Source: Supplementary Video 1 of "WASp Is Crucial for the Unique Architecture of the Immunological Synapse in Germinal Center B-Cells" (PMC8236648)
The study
The authors isolate germinal center B-cells from the spleens of mice immunized with sheep red blood cells, place them on planar lipid bilayers carrying Fab' fragments of anti-mouse IgM+G antibody (a stand-in for membrane antigen that engages the B-cell receptor), and test what WASp, an activator of Arp2/3-mediated branched actin polymerization, does at the contact.

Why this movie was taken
It compares live cells meeting the bilayer. Left panel: wild type (WT); right panel: WASp knockout (WKO). Both are interference reflection microscopy (IRM), grayscale with no fluorescent marker: dark means cell membrane close to the bilayer, lighter means membrane further away; a cell that has landed but is not yet close enough to bind appears as a pale shadow. One frame every 2 s, at 37°C, played at 20 frames per s; printed clock (read as min:s) runs 00:00 to 07:12. Scale bar length is not stated for the movie (3 µm in the paper's figures).

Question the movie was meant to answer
How does the contact between cell and bilayer change over time, and does it differ between WT and WKO cells?

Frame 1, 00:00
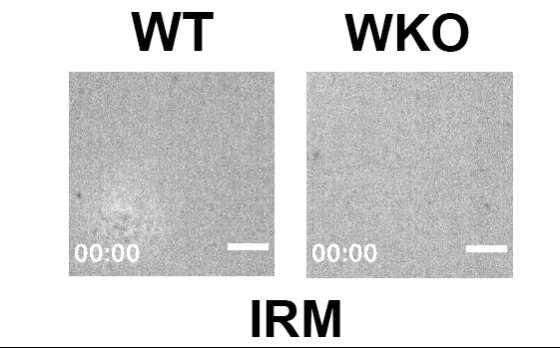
Germinal center B-cells test their B-cell receptors by physically engaging antigen on another cell's membrane; here the bilayer's anti-IgM+G Fab' plays that antigen, binding the receptors themselves. Receptors can bind only where the plasma membrane comes within tens of nanometres of the bilayer, so the cell has to push past its glycocalyx and microvillar surface. In naive B-cells, receptor signalling drives actin polymerization that spreads the membrane, followed by contraction that gathers antigen inward. Germinal center B-cells are known from other work to behave differently, often holding antigen in small, dynamic, actin-rich clusters and pulling on it strongly. WASp activates Arp2/3 to build branched actin, so removing it asks how far this network is needed to form, shape and maintain the contact, and whether N-WASp or formins can substitute.

At the start, a WT B-cell is hovering over or just touching the bilayer: it casts a pale shadow with only faint, darker mottling inside, so most of its membrane is still too far away to bind. The mottling may be microvillar tips probing the surface, though it barely rises above the noise. No WKO cell has arrived yet; its bilayer is essentially bare, so the two cells' contact times must be counted from their own landings.

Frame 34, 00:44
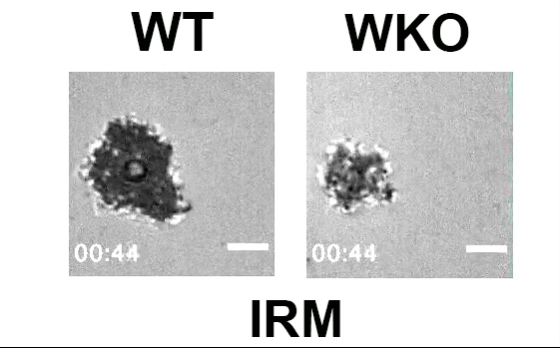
The WT cell has turned a first foothold into a broad, tight contact within about 30 s. A small patch of membrane touched down by 00:14, then the contact advanced outward through uneven lobes into a nearly continuous dark footprint. That speed and ragged edge suggest receptor-triggered, branched-actin protrusion, with new receptor-ligand bonds holding each advance, although adhesive zippering could contribute. Between 00:36 and 00:44 a small dome of membrane lifted off within the footprint, ringed by close contact. It could be trapped fluid or an inward pull; IRM cannot tell which.

The WKO cell came down about ten seconds later, hovering until about 00:20 and making its first small dark contacts at 00:22-00:24. It can still attach without WASp, perhaps using N-WASp or formins, but its contact is smaller and broken by many lifted gaps. Age explains only part of this: about 20 s after its own touchdown, near 00:34, the WT contact already covered roughly 40% more area and was more continuous. In the paper's companion Lifeact-GFP movie, whose outlines and clock match these cells, the first actin at the bilayer is mainly one patch in WT but separate foci in WKO. This hints at weaker membrane flattening without WASp, from one cell each.

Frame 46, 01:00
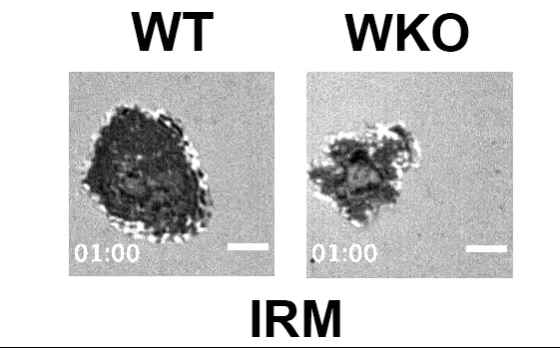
The WT cell keeps spreading, but unevenly: its membrane advances on the side facing the open bilayer and at the lower end, while the opposite flank barely moves. The notch between its lobes fills, giving a rounder, nearly continuous contact. From about 00:52, arc-shaped folds line the advancing side, as expected if an actin-driven lamellipodium is ruffling there. The central dome loses its sharp ring by 00:52, leaving shallow, patchy lifting, so it was a transient detachment rather than a fixed structure.

The WKO cell also spreads, doubling its contact area, so protrusion does not strictly require WASp; N-WASp or formins probably drive it. It pushes out separate arms with notches between them, and its scattered gaps give way to one larger lifted centre. About 37 s after touchdown it reaches some 85% as far across as WT did at that age, near 00:50, but its contact covers only about 70% of the area. That strengthens the hint that WASp helps fill in and flatten the contact, though still from one cell each.

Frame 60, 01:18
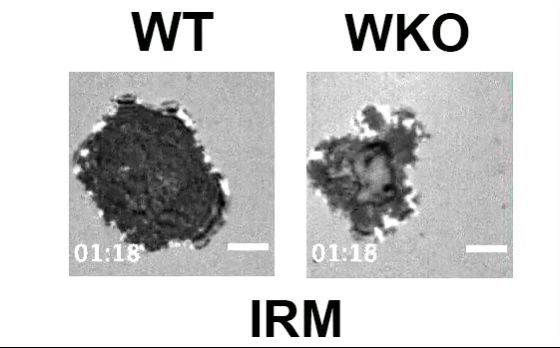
The WT cell is now spreading on nearly all sides and pressing its membrane flatter. The flank that lagged before 01:00 pushes outward, mostly from 01:06, while the lower end keeps advancing. Small folds rise at two upper corners and along the lower leading margin; their alternating bands suggest sloping or ruffled membrane, so the dark bands there need not be contact. The shallow lifting inside mostly disappears, as expected if a branched actin sheet pushes membrane down while new receptor bonds hold it.

The WKO cell also extends, sending out upper and lower lobes and filling the notch on its open side by about 01:12. Its centre does not settle: the lifted region persists and widens, with tight spots along its rim. About 55 s after touchdown its span is roughly five-sixths of WT's at that age and its contact about 70% of the area, though it meets the panel edge and is slightly cropped. Reach and central apposition are therefore both reduced. In the companion Lifeact movie actin is sparse beneath the WKO centre but densest beneath the WT centre. That fits too little actin there to press the membrane down, although membrane lifted out of the thin TIRF layer would also look dim; inward pull or trapped fluid remain possible.

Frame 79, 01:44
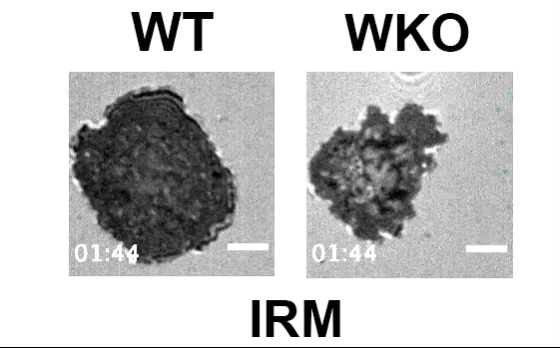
The WT cell is still spreading on most sides, adding about a quarter to its area, while its upper end organizes into one broad lamellipodium. The two small corner folds there join into a continuous front by about 01:26, and from 01:36 this front bulges outward with parallel bands behind it, as ruffled or sloping membrane would produce. The open side and lower end advance first, before about 01:30, and the upper front mostly afterwards. Most lifted pockets along the margin close as the edge settles, although a notch remains beside the upper front. Such a coherent front fits branched actin; the companion Lifeact movie shows actin in this lobe, but less than beneath the cell centre.

The WKO cell's margin also settles: its upper arms fill in and its pale lifted fringe largely disappears by 01:44. The single raised centre breaks into smaller lifted patches among tight spots, so it was not a stable dome. About 80 s after touchdown, its contact is more lobed, less evenly apposed and only about 64% of WT's area near 01:32, so the shortfall in area persists. WASp-independent protrusion probably continues, but less coordinated and flattening less membrane.

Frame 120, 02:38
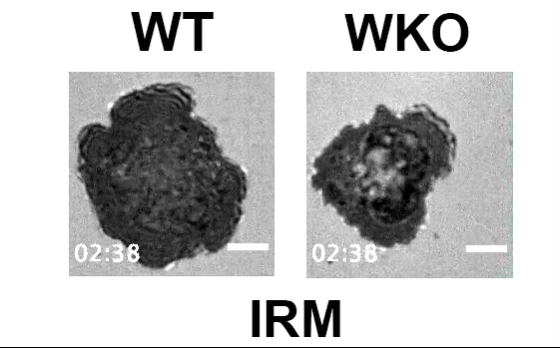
The WT cell has mostly finished its rapid spreading, and its edge is now reorganizing locally. The upper lamellipodium persists and gains parallel bands, probably from stacked ruffles or sloping membrane, while notches remain beside it. By 02:38 the open-side flank also bulges into a separate lobe. Inside, the membrane stays broadly flat, so this lively edge does not disrupt close apposition.

The WKO cell separates into two zones from about 01:52: a smoother outer skirt and a rounded, uneven interior, where pale lifted patches keep shifting beside very dark ones. The skirt is probably thin lamella and the inner border the cell body's margin; reflections from the upper membrane could contribute, so darker need not mean closer. The notch between its two upper arms grows shallower but is still open at 02:38, while the larger arm loses its side notch and forms a banded front from about 02:24. This tempers my earlier suggestion of poorly coordinated protrusion: a coherent front can form without WASp. Yet about 135 s after touchdown, its contact is only about 63% of WT's area near 02:28 and its centre is still lifted, so both smaller size and poorer central flattening persist.

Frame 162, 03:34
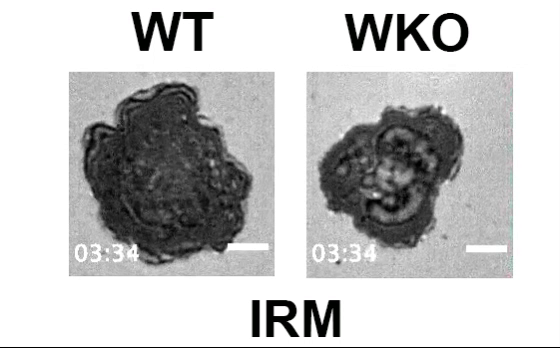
The WT cell has stopped gaining ground and the WKO cell adds only about 6%, partly as the notch between its upper arms closes at 02:42-02:50; the main change is now beneath the cell body. In the WKO cell, two crescents of membrane rise just inside the inner border, at the lower end from about 02:46 and the upper end by 03:00, and both last to 03:34. The lower crescent replaces one of the darkest patches, as expected if membrane there is moving away from the bilayer, although reflections from above could contribute. With the raised centre, pale lifted membrane peaks near 03:06 at about a third of the interior, then partly settles to about a quarter by 03:34. Small lifted spots also gather in one lobe, while the outer skirt stays smooth and its banded front flattens by 03:06, then ruffles again. Protrusion and central attachment are therefore behaving separately; inward actomyosin pull or trapped fluid could lift the centre.

The WT interior stays mostly flat at the same contact age, near 03:24. By 03:34, however, it gains a faint inner arc and scattered lifted spots on one flank, while bands deepen around its upper lobes and lower margin, and its lower end draws back slightly. These may be early signs of edge loosening or inward pull, so its apposition is not fixed.

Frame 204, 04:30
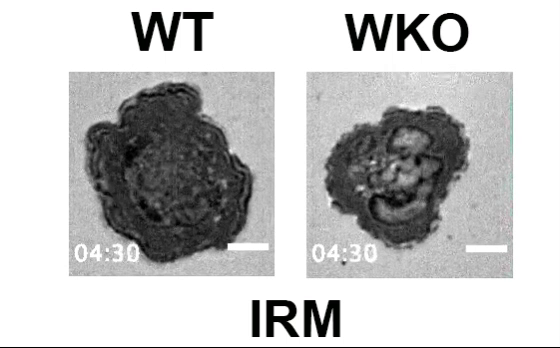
The WKO cell is again losing close apposition beneath its body while its outer skirt holds: pale lifted membrane grows from about a quarter to a third of the interior, close to its 03:06 extent. The upper crescent broadens into a wide lifted pocket by about 04:12, and many tight spots between the two crescents shrink to thin lines dividing neighbouring pockets. The lower crescent persists beside one very dark patch. Because the footprint hardly changes, this is not whole-cell retraction. Weak support from branched actin under inward actomyosin pull could explain it, as could fluid pressure; in the companion Lifeact movie actin beneath the body falls by about a fifth while the margin keeps its signal, which suits weak support, though raised membrane would also dim. The thin lines may be remaining attachments.

The WT cell is now developing two zones too: its faint arc grows into a nearly complete border around a mottled interior, with very dark patches along it by 04:30. In the Lifeact movie, WT actin thins between the margin and a dense central cluster that lies inside this border. Zoning is therefore not specific to WASp loss; WT's interior simply appears later and far less lifted. My suggestion of edge loosening is not supported, since the lower margin flattens by 04:02 and the flank's lifted spots become fewer, so the WT edge can still repair its contact.

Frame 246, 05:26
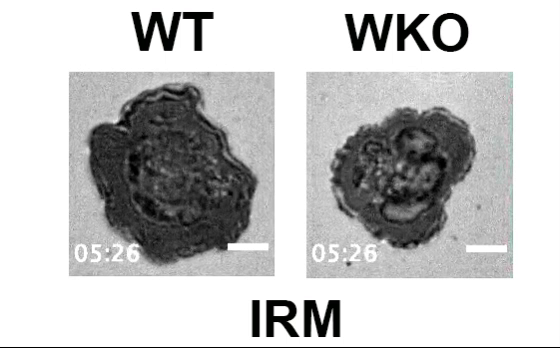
The WKO cell is regaining some close apposition beneath its body, so the loss I described at 04:30 is not one-way: pale lifted membrane falls from about a third to a fifth of the interior. The upper pocket narrows by 04:40 and darkens across much of its area by 05:26, while the central pocket fills with dark spots and a very dark patch builds along its rim from 04:48. The lower crescent persists, and small lifted spots spread through the neighbouring lobe. Lifting is therefore being redistributed, as expected if local pulling and re-attachment compete. A burst of N-WASp-driven actin is an unlikely cause, because the Lifeact signal beneath the body keeps falling in the companion movie; slackening pull or shifting fluid could let the membrane settle, and some darkening may be interference rather than contact.

The WT cell is losing some flatness inside. Its inner border sharpens, and lifted spots return to the open-side flank from about 04:58, so the earlier repair there was temporary. Its opposite margin, however, loses most of its bands by 04:58 and settles, while the upper lobe keeps ruffling. Both interiors are now mottled, but WT's remains much less lifted, narrowing the difference without erasing it.

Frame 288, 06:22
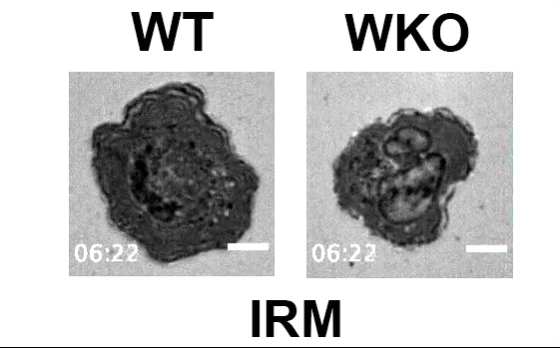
The WKO cell is gathering its scattered lifted membrane into fewer, larger pockets. The lower crescent swells by 05:54, and the tight band between it and the central pocket breaks up by 06:04, leaving one large pocket crossed by a broken row of dark spots at 06:22. Pale lifted membrane rises to about a quarter of the interior at 05:54 but is back near a fifth by 06:22, so the apposition regained at 05:26 is moved around more than lost. The upper pocket instead rounds into a compact compartment split by a thin bar, while the neighbouring lobe loses most of its pale spots, so that region flattens again. Smooth, dark-rimmed pockets would fit fluid held inside an adhesive seal, with the spots as surviving attachments; inward actomyosin pull could also hold them up. The skirt stays flat as its edge ruffles.

The WT cell keeps its footprint and a mostly flat interior. Very dark patches on one flank merge into a larger crescent, possibly tighter contact or reflections from above, while the lower inner border fades. The opposite flank's lifted spots dwindle by 05:54, then return by 06:22, so attachment there keeps turning over without forming large pockets.

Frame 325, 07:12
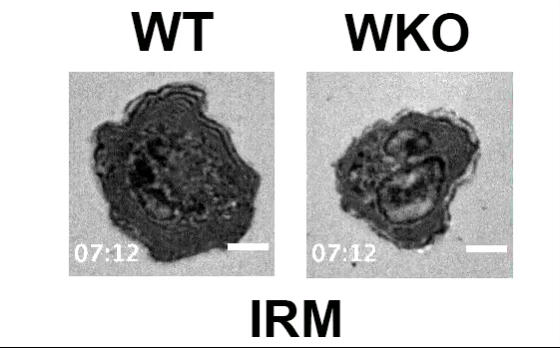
The WKO cell's lifted membrane has organized into two stable, dark-rimmed pockets. In the upper one the thin bar shrinks to a dark central spot by about 06:38, and in the lower one the broken row thickens by about 06:36 into a dark, still spotty core within a pale ring that lasts to 07:12. This nesting weakens my reading of the spots as surviving attachments: domed membrane rising further at its middle could turn dark again by interference. In the companion Lifeact movie the lower core is nearly as actin-poor as its pale ring and well below the skirt, so it is not an actin-rich tether. Trapped fluid or inward actomyosin pull could still hold the domes up. The skirt partly fills its notch while its outer margin ruffles, and small lifted spots grow coarser in the neighbouring lobe.

The WT interior is becoming more uneven rather than lifting overall. Its very dark crescent first lengthens along the lower border, to about 06:36, then breaks up from about 06:48, and a small pocket replaces part of its lower end, as happened earlier in WKO. The open-side flank straightens and the upper lobe keeps ruffling. Neither footprint shows a clear late contraction like that of splenic B-cells after about 3 min (PMC3818172); WT has lost only about 3% of its peak area. In this single pair, WASp loss leaves spreading possible but gives a smaller contact with far more persistent central lifting.

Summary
Germinal center B-cells engage antigen by pressing their membrane close enough for B-cell receptors to bind. Actin protrusion probably extends the contact and bonds hold it; actin and bonds are not visible here. The WT cell hovered at 00:00, touched down by 00:14 and became broadly apposed by 00:44. It then spread through ruffling fronts and nearly filled its final outline by 02:38, with a flat interior. The WKO cell made its first small contacts about ten seconds later, at 00:22-00:24. It advanced through separate arms around a lifted centre at 01:18, then formed a flat outer skirt around an uneven interior by 02:38 and closed its last upper notch by about 02:50. Thereafter WT held its size and WKO gained about 7%, while their edges ruffled; their slow shift matches that of nearby debris, so it is stage drift rather than crawling. Beneath the WKO cell body, lifted regions kept rearranging: pale membrane took up about a third of the interior at 03:06 and again around 04:30, a fifth at 05:26, and gathered into two domed pockets by 07:12. The WT interior became mottled by 05:26 and gained one small pocket by 07:12.

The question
The movie answers how contact changes clearly for these two cells: patchy touchdown, rapid spreading for about two minutes, then a nearly stable footprint with continuing internal and edge remodelling. There is no clear late contraction; WT loses only about 3% of its peak area. It answers the genotype difference only partly. The WKO contact is smaller (about 70% of WT's area at matched age early on, 64% near 01:44 and 68% at the end) and much less flat centrally, as 01:18, 02:38, 05:26 and 07:12 show. The later landing therefore explains little of the difference. WASp appears to support contact size and central apposition without being required for attachment or protrusion. In splenic B-cells, WASp knockout likewise leaves the pattern of spreading intact but makes it smaller (PMC3818172). One cell per genotype cannot exclude cell-to-cell variation.

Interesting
1. Central and peripheral apposition separate in the WKO cell: its skirt flattens while its interior lifts (02:38–07:12). The paper's Lifeact-GFP movie, with matching outlines and clock, shows actin beneath the WKO centre sparse from about 01:18 while its margin stays labelled; WT keeps a dense central cluster that shrinks with time. WASp may therefore matter most beneath the cell body, with N-WASp or formins driving the edge. The pattern is clear, the mechanism a guess, because lifted membrane also leaves the TIRF layer and looks dim. Test by correcting Lifeact with a membrane marker while inhibiting Arp2/3, formins or N-WASp.

2. WKO pockets acquire dark cores by about 06:38. The lower core is as actin-poor as its pale surround, so an actin-rich tether is unlikely; domes high enough to turn dark again by interference, or attachments without much actin, remain. I am unsure which. Multi-wavelength IRM would measure height; sharper imaging of fluorescent antigen would reveal bonds; myosin II inhibition or a fluid-phase dye would separate pulling from trapped fluid.

3. The WT interior grows more uneven late, with darker and lighter patches but little overall lifting, while its central actin cluster shrinks. This could be a mild form of WKO: WASp loss might exaggerate a normal process rather than create a new one. Confidence is low. Longer recordings of many cells, aligned to touchdown, plus acute WASp degradation after spreading, would test this.

